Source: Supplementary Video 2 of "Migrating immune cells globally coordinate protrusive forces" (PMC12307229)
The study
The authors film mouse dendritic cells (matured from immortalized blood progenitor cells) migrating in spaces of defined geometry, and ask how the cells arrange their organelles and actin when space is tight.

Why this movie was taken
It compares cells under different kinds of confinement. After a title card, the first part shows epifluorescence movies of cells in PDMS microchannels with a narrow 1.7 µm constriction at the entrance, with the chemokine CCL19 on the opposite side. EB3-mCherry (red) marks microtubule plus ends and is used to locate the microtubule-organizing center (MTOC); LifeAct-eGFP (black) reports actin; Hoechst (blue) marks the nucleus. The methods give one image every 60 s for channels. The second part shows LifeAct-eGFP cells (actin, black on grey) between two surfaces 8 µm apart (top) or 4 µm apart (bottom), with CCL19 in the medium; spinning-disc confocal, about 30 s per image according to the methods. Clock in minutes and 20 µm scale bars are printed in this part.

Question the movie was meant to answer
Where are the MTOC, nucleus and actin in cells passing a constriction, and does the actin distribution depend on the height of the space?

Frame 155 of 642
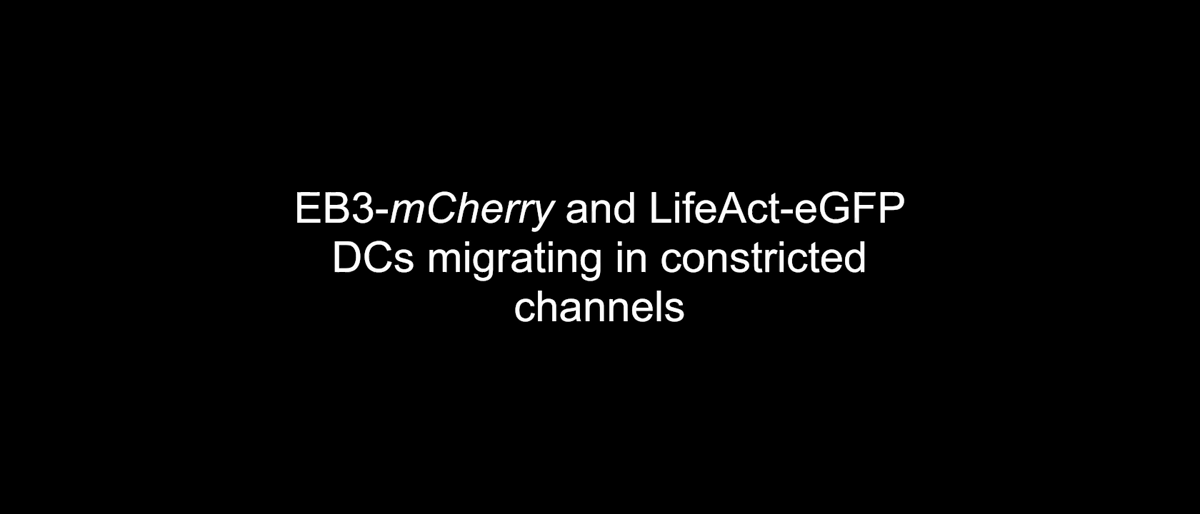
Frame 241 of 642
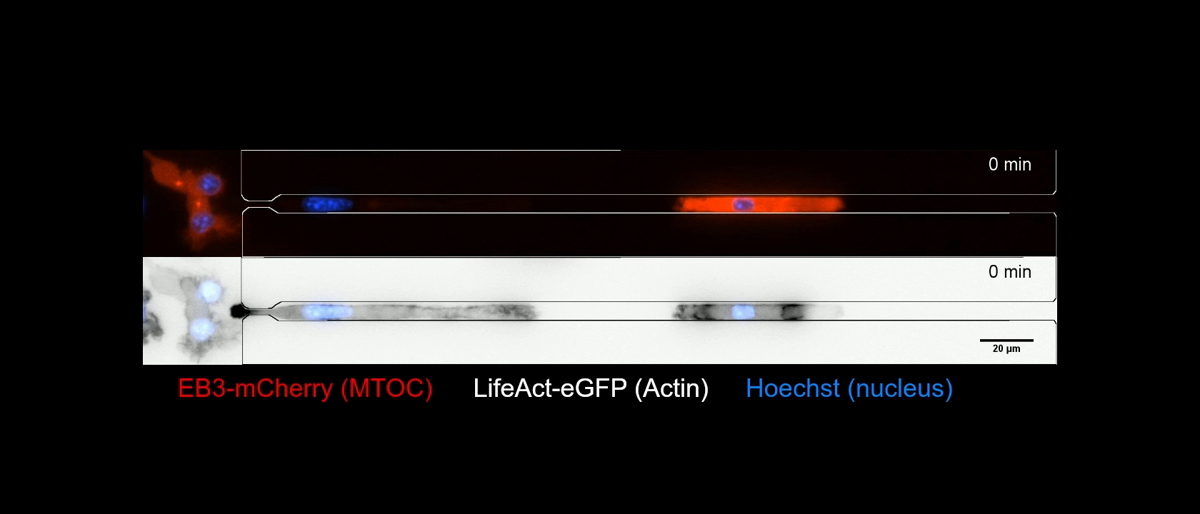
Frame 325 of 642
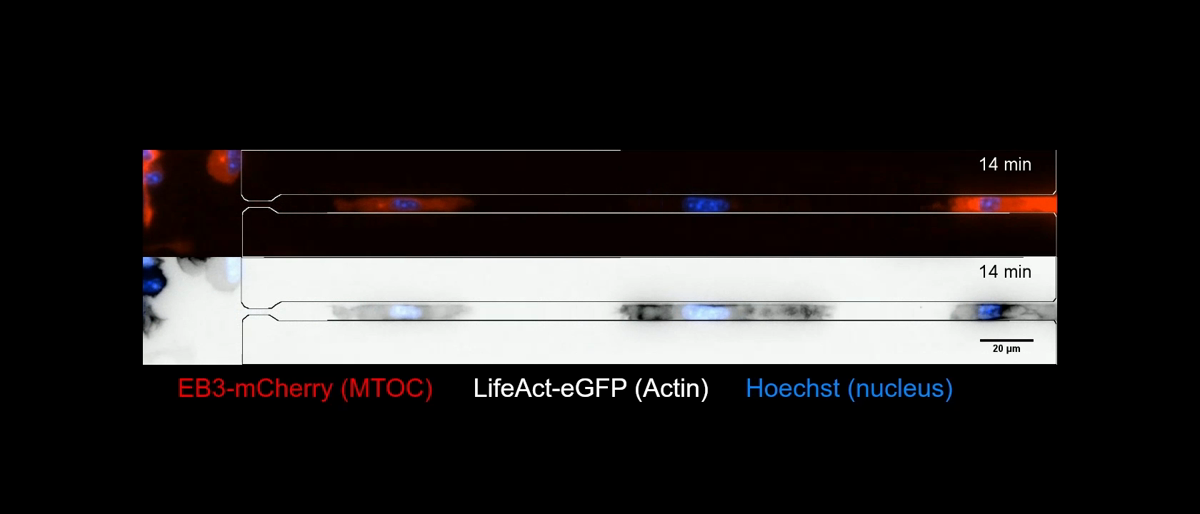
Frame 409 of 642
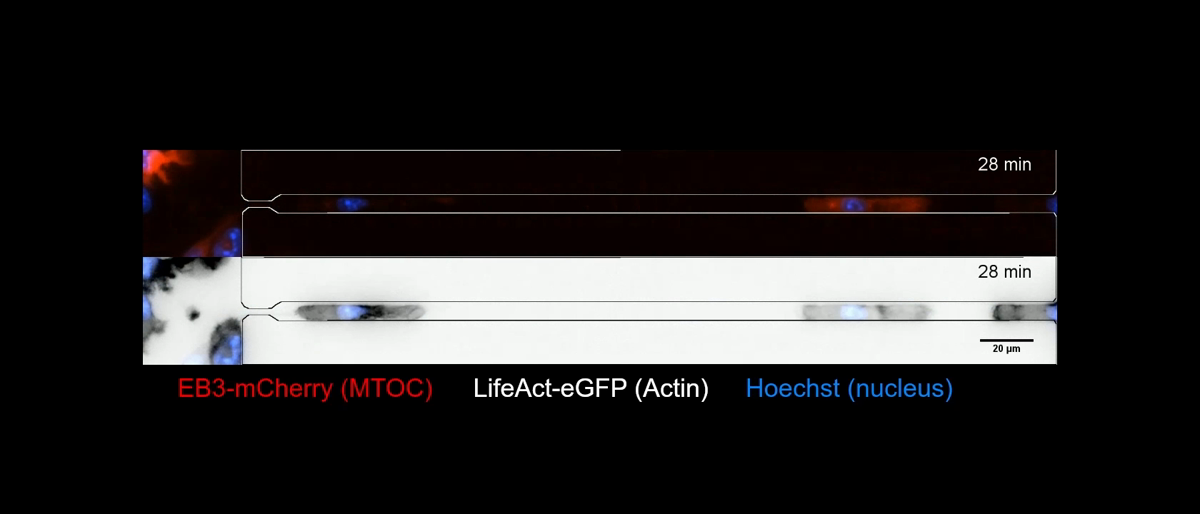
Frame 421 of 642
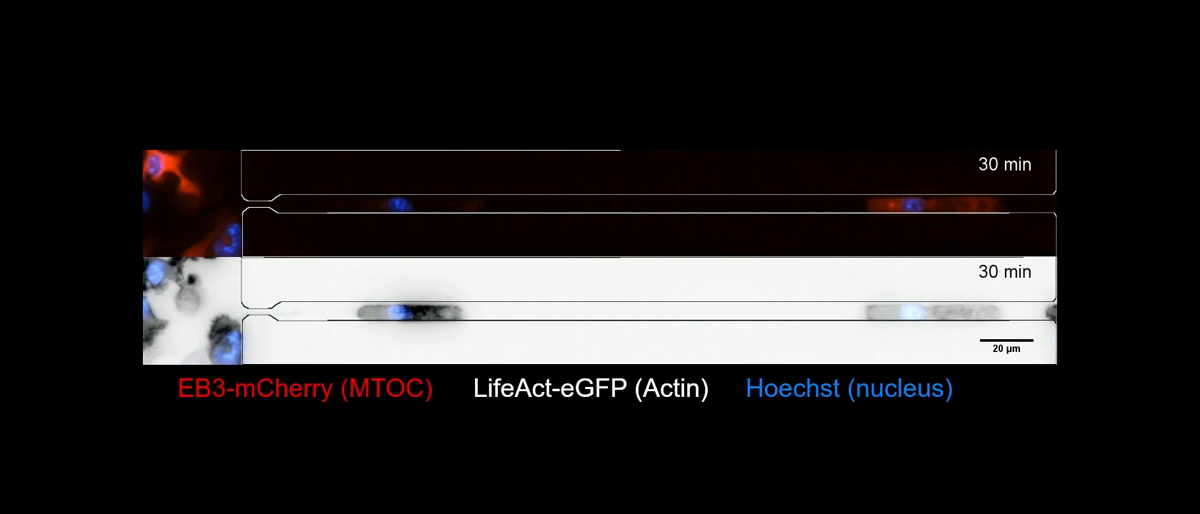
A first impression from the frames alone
The MTOC enters the constriction first, then the nucleus overtakes it in the wider channel. Seen: the EB3 focus turns to the mouth at 5 min and is inside at 7 min with the nucleus still outside. The nucleus is through by 11 min, and from 12 min a compact focus trails it by about 5 µm. Other channel cells differ: the newest keeps its focus behind the nucleus throughout, and the second keeps a faint one ahead. Inference: local width may set organelle order, with the thin MTOC region entering a gap the nucleus cannot, or the nucleus may be pushed past the MTOC by rear contraction when it pops free. The crossing itself is not resolved.

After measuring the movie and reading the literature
Centrosome leads into the gap, nucleus overtakes after
In one of four filmed dendritic cells, the microtubule-organizing center went into a 1.7 µm gap ahead of the nucleus and lay behind it two to three minutes after the nucleus came through, a reversal the authors already describe and illustrate with this movie.

What cannot be answered here comes first: the cause of the reversal. The movie has one clear case, one image a minute and no contractility marker, and no other movie I opened combines an MTOC label with a constriction.

What is seen is sound. In the third of four channel cells, the EB3 focus marking the microtubule-organizing center (MTOC) is 5.4 µm ahead of the nuclear centroid at 6 min, when it sits at the mouth, and 8.4 µm ahead at 7 min, when it is inside and the nucleus is not (pictures). The nucleus enters at 9 min and is out at 10 min after a 14 µm jump. At 12 min the focus lies 7.3 µm behind the nucleus, and it is behind in all 19 images from 12 to 30 min. The kymograph shows one continuous cell. Both structures move forward and the nucleus moves faster, so it overtakes.

The crossing itself is not resolved. At 10 and 11 min the best candidate peak is only 1.17 and 1.47 times the next, and lies over the nucleus.

The other cells do not follow one rule. The second carries a faint spot ahead of its nucleus in 21 of 21 images in the wide channel. The fourth faintly trails its MTOC after passage and cannot be read during entry. The first is near saturation. So the full sequence is seen in 1 of 4 cells, and in 1 of 2 filmed entries.

This counts against local width setting organelle order. The paper's numbers agree: at 1.7 µm about half of cells lead with the MTOC, not significantly more than in straight channels, whereas 1.2 µm has a strong effect. I think it likelier than not (about 60%) that holding up and then releasing the nucleus caused this reversal; a coincidental switch remains possible (about 30%). Rear contraction may help. The peer review file shows rear myosin and reduced passage under ROCK inhibition, but at 1.2 µm and without MTOC order.

The finding is not new. The paper states that cells 'reverted frequently to a nucleus-first configuration' in the straight part, citing Fig. 1g and this video, and Fig. 1f shows both orders. Mobile centrosomes are also described in Dictyostelium and medaka leukocytes. What remains is a timing, 2-3 min after nuclear release, in one cell.

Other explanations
(a) Rear myosin contraction pushes the nucleus past the MTOC. For: the 14 µm jump; the peer review file reports rear myosin light chain build-up, and fewer cells passing with ROCK inhibitor. Against or missing: both were at 1.2 µm, with no significant build-up at 2.5 µm; 1.7 µm was not shown and MTOC order not scored. About 30% as a contributing force, untested; compatible with the best explanation.
(b) Front-back switching unrelated to the gap. For: about 40% of cells in straight channels are MTOC-first, and leukocyte MTOCs shift continuously in medaka. Against: one switch within 2-3 min of release, then none in 19 images; but n = 1. About 30%.
(c) EB3 focus misread (thin-layer brightness, nuclear overlap, non-centrosomal focus). For: weak peaks at 9-11 min, widefield. Against: one compact focus before and after; the paper says nearly all microtubules come from one site. About 5%.
(d) Swapped cell identity: several cells crowd the mouth, but one nucleus passes and the red body is continuous. Under 3%.

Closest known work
Nearest: PMC12307229 (opened, the source): same reversal, same movie. Left over is only the minute-by-minute timing in one cell.
PMC9179490 (opened, passages): Dictyostelium in channels and pillars; centrosome usually behind the nucleus, displaced at obstacles and reoriented within seconds. Different organism; no tight constriction in the passages read.
PMC4197085 (opened, passages): medaka leukocyte MTOCs shift front to back continuously in wound migration; no defined geometry.
PMC4796365 (opened, passages): dendritic cells pass constrictions using Arp2/3 actin around the nucleus; nocodazole raises passage rate; no MTOC order in the passages found.
PMC12804990 (opened, passages): centrioles of dendritic cells in T cell activation; nothing on constriction order in the passages found.
PMC6015082 (abstract only): tumor cells with centrosome-centered MT1-MMP stores ahead of the nucleus in confined migration.
Renkawitz 2019, Nature, could not be opened, so earlier reports there are unchecked.

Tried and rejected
Automatic focus picking at 9-11 min locked onto the drawn wall (x274); replaced by local maxima away from it, whose contrast is weak at 10-11 min. The 11 min nucleus is dim and its centroid shifts by 4 px with the mask. First cell rejected for near-saturated red. Fourth cell cannot be read during entry: a brighter red neighbour lies behind it and its own EB3 is near background. Videos 4 and 10 gave no repeat. The 27-28 min jump was not used for speeds.

